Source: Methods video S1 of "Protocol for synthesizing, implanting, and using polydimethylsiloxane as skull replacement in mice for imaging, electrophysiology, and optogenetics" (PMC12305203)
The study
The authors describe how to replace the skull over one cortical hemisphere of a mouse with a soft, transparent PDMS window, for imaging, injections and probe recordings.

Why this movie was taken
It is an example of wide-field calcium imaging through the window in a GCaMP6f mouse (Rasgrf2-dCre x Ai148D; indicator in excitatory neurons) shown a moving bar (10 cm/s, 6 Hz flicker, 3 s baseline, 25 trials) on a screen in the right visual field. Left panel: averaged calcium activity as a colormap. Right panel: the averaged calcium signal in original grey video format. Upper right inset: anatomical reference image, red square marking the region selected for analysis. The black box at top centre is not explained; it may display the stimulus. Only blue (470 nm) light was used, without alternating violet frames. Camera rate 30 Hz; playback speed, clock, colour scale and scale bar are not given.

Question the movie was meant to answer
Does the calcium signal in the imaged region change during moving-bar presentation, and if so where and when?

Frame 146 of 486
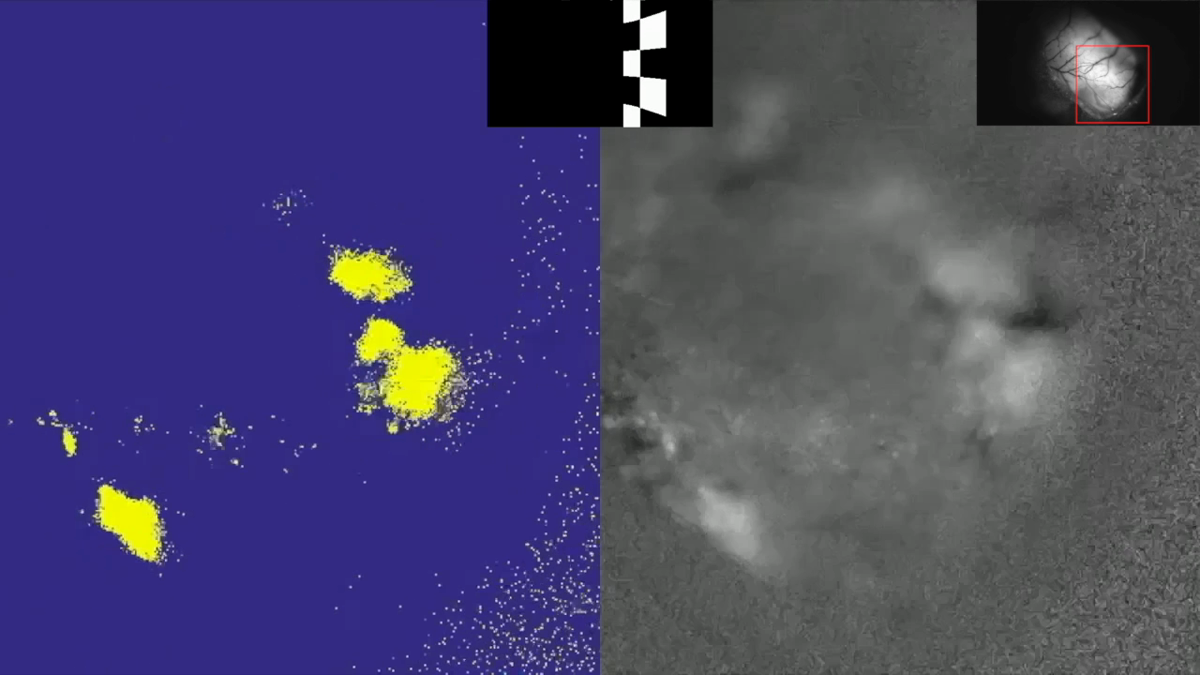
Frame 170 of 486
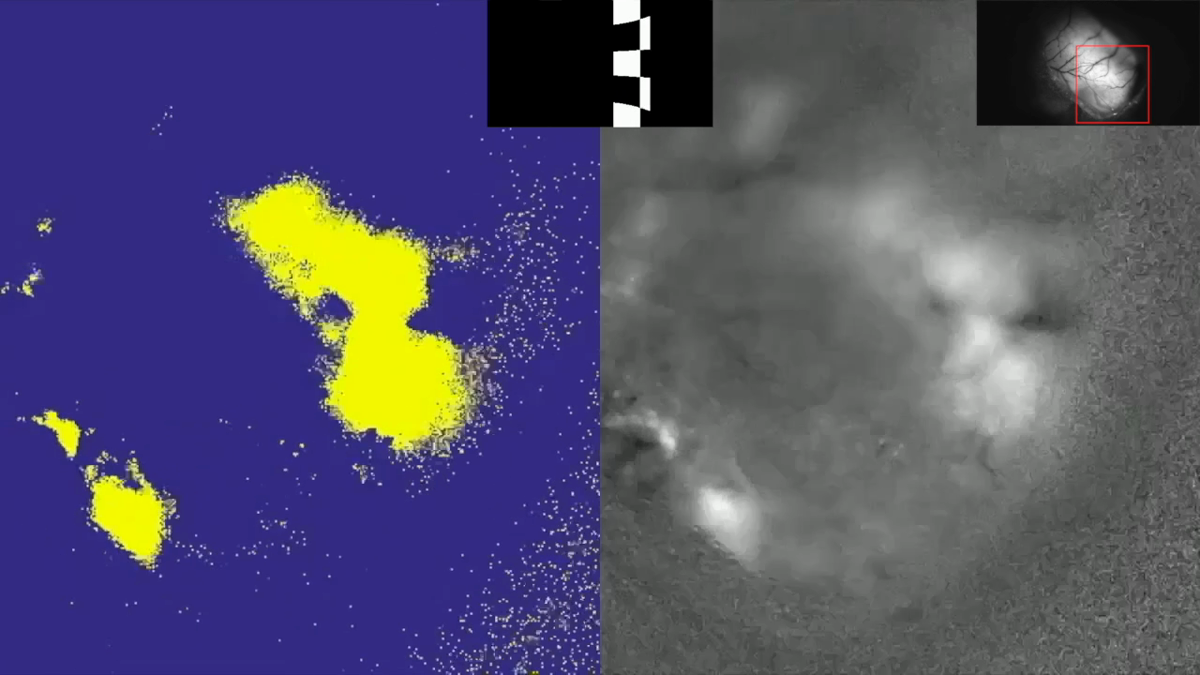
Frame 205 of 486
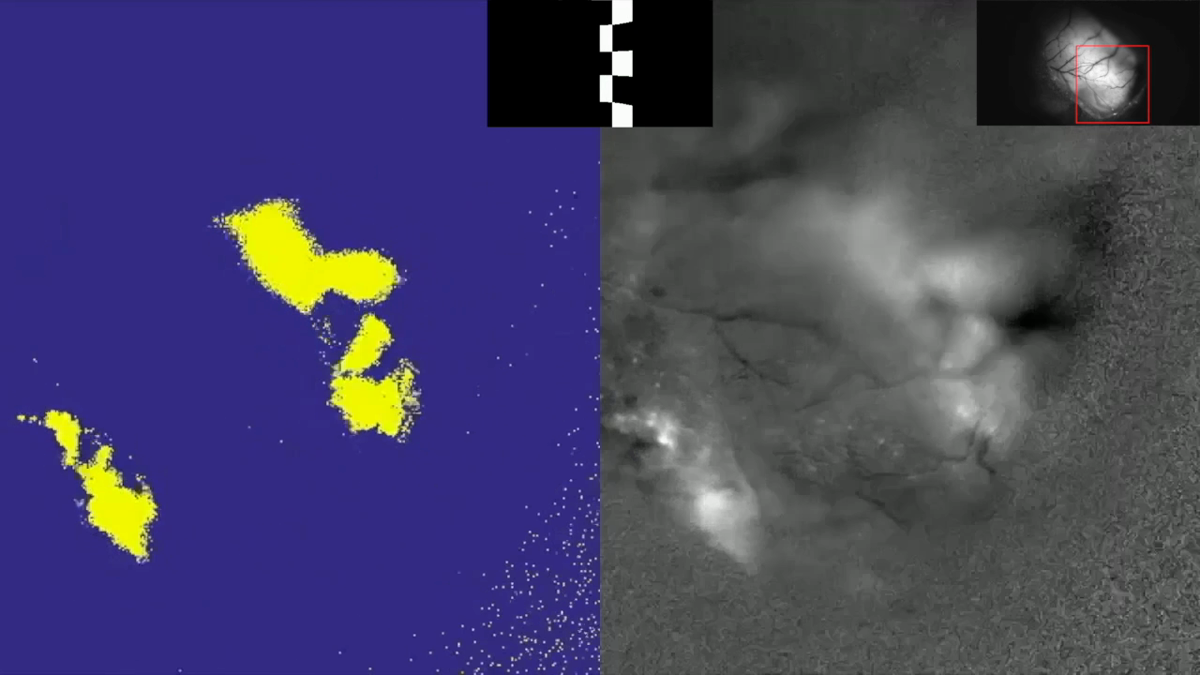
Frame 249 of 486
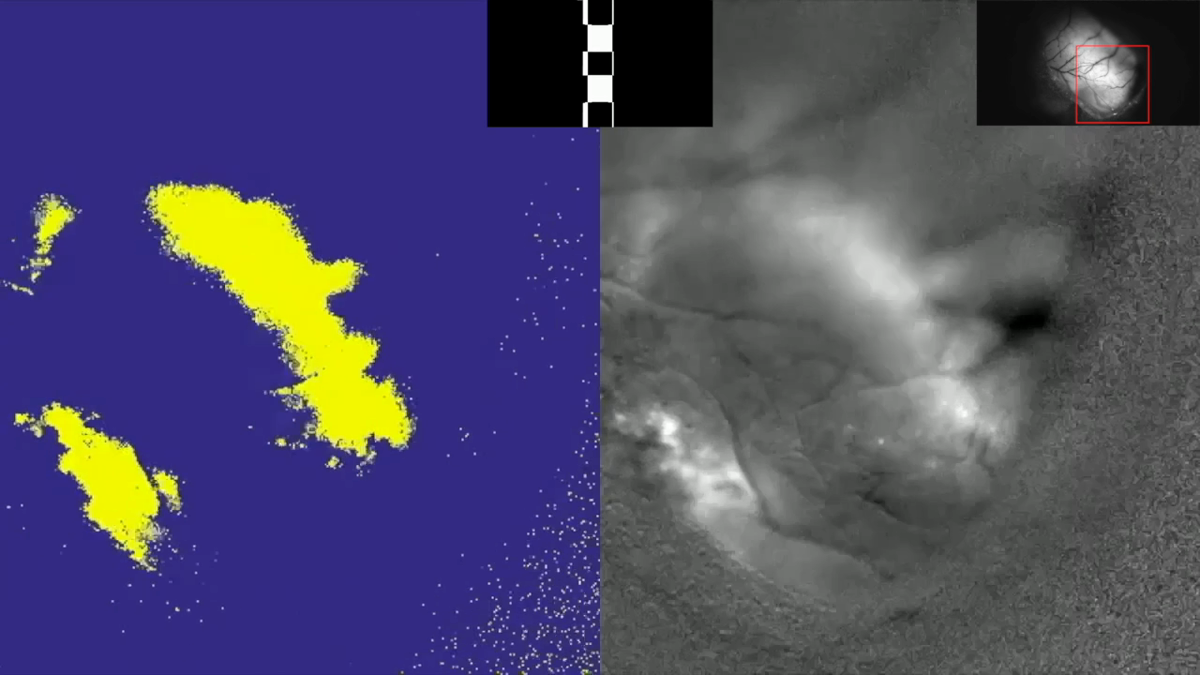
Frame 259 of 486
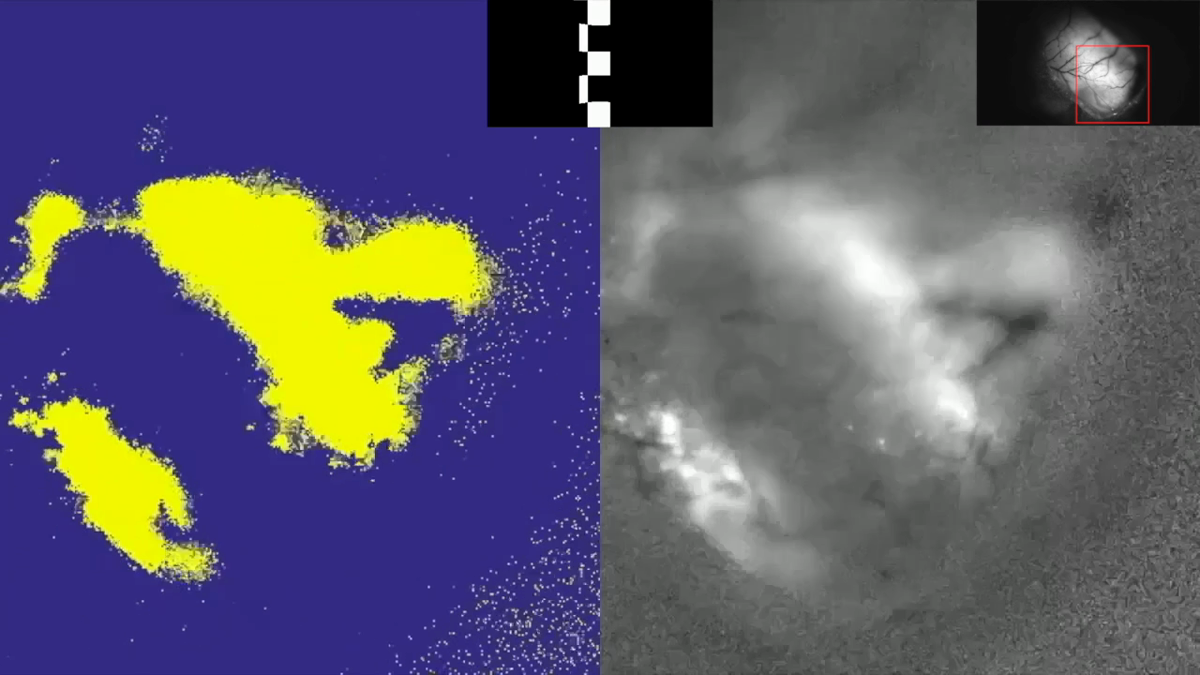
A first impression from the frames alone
A dark zone starts inside the earliest active core and trails the activity inward. Frames: a dark streak appears between the two lobes at about 125-146, within the brightest core of the first response. It enlarges through 205-222, covers the former upper patch by 347-375, and ends below baseline over most of the previously active cortex. A second dark wedge grows beside the elongated patch from about 305-318. Established: active cortex dilates its vessels, and haemoglobin absorbs both blue excitation and green emission. Inference: delayed blood volume follows the neuronal wave and masks calcium. Its depth and long persistence are notable; the display clips it to black, so its true size is unknown. Suppressed firing or activity-linked acidification lowering GCaMP fluorescence could add to it.

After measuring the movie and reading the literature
Probable blood-flow shadow follows visual cortex activity
After most strips of visual cortex light up to a moving bar they turn darker than before the stimulus, probably because extra blood flows in and blocks the light, a well-known artefact that this single-colour recording could not measure.

The cause of the dark zone cannot be tested directly here: there is no absorption channel, no GFP-only animal and no spike record for this stimulus. What follows separates the seen from the inferred.

Seen: a moving bar sweeps activity across the left visual cortex and a dark wake follows. Of 2,608 active blocks, 2,089 (80%) later darken; 519 do not. The streak in the early core is first only relatively dark, is clearly below baseline from about frame 140, and black at 210. The core goes black at 298, the band centre at 368 and the upper left at 473. Median lag from peak to dark is 105 frames, roughly 2-4 s depending on the unknown clock. Dark tissue grows in steps to 58% but vanishes near frame 270, with fluctuations shared by low-response tissue. Background hardly moves, so drift and bleaching fail.

Inferred: active cortex draws in blood, and haemoglobin hides the calcium light. The recording used blue light alone, and uncorrected GCaMP is known to peak and then dip below baseline as the haemodynamic response peaks. The movie's own support is moderate. Late dark structure matches a vessel map made from frames 1-57 (r 0.29, shifted maps at most 0.12), and 70 of 290 vessel points are darker than both flanks at frame 400 (shifted maximum 44). But that can arise simply because tissue brightens and vessels do not. A stricter sign, vessels below baseline between bright flanks, was striking in one branch chosen for its darkness and failed on six independently chosen segments: 0 of 290 points at frame 400, at most 7 at any tested frame, no more than shifted positions. Those segments may include veins, which dilate less, but this was not tested. The early streak's vessel match is weak. I therefore put blood volume at about 85% as main cause, and do not exclude real neuronal suppression beneath it.

The paper does not discuss the dimming in the passages found. Its Gabor traces end below baseline in both boxes, without comment. Figures 6 and the graphical abstract do not show this experiment.

The nearest opened paper, PMC5003860, reports the same dip and vessel artefacts with measured absorption; PMC12119086 shows GFP, which cannot report calcium, falling on gratings under two-photon in mouse V1. Only the travelling form is left, and it follows from the known effect. Late darkness in this movie should not be read as inhibition without an absorption control.

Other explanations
- Neuronal suppression below resting rate after the bar (about 12% as main cause, larger as a contributor). For: broad darkening follows the map; vessels are not generally below baseline between bright flanks. Against: the one branch that is, and the expected blood signal in uncorrected data. No spikes to test it.
- Acidification or other indicator effect (about 1-2%). For: delayed and activity-dependent. Against: nothing decisive here; not testable.
- Bleaching, LED drift, baseline choice (under 1%). Against: background falls by at most about 25 and low-response tissue about 7, versus at least 85 (clipped) in the zone.
- Brain motion (under 1% for the broad zone; real at vessel edges in frames 25, 56 and 486). It could inflate vessel correlations, though pre-response controls are near 0.
- Arousal or running as modulator (not excluded). For: low-response tissue shares fluctuations with the early core (r 0.70) and the late region does so at 0.41; the dark zone vanishes near frame 270. Against as sole cause: the local order.

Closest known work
Nearest, opened: PMC5003860 (Ma et al. 2016). Same: uncorrected GCaMP6f peaks, then dips below baseline as haemodynamics peak, with strong vessel artefacts. Differs: whisker stimulus, measured absorption, no travelling bar. What is left as new: only that the shadow travels with a bar, which follows from the known effect.
- PMC12119086, opened. Same: in mouse V1, GFP falls on gratings under two-photon, and wide-field GFP responds to grating onset; attributed to vessels. Differs: no moving-bar map.
- PMC8608657, opened. States raw wide-field GCaMP is contaminated by haemoglobin.
- PMC8826313, abstract only. Intrinsic haemodynamic mapping of mouse visual areas; no GCaMP dimming.
- PMC5218535, word search only. No passage on dimming found.

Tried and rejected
- Absolute vessel darkening as a general proof of blood: failed on independently chosen vessels, 0 of 290 points at frame 400 and at most 7 of 290. The segmentation also missed the branch used in a check.
- Registering the 73-px inset: above null at zero shift only at 208-222 (0.22 vs 0.17), with a 12-px offset.
- Puncta within the dark zone: fewer than in bright tissue (156 vs 932 per 10,000 px at frame 470); clipping makes this uninformative, and it does not favour masking.
- Dark centroid as a wavefront: leftward (1033 to 858) but not monotonic.
- Absolute seconds and percent dF/F: not recoverable.

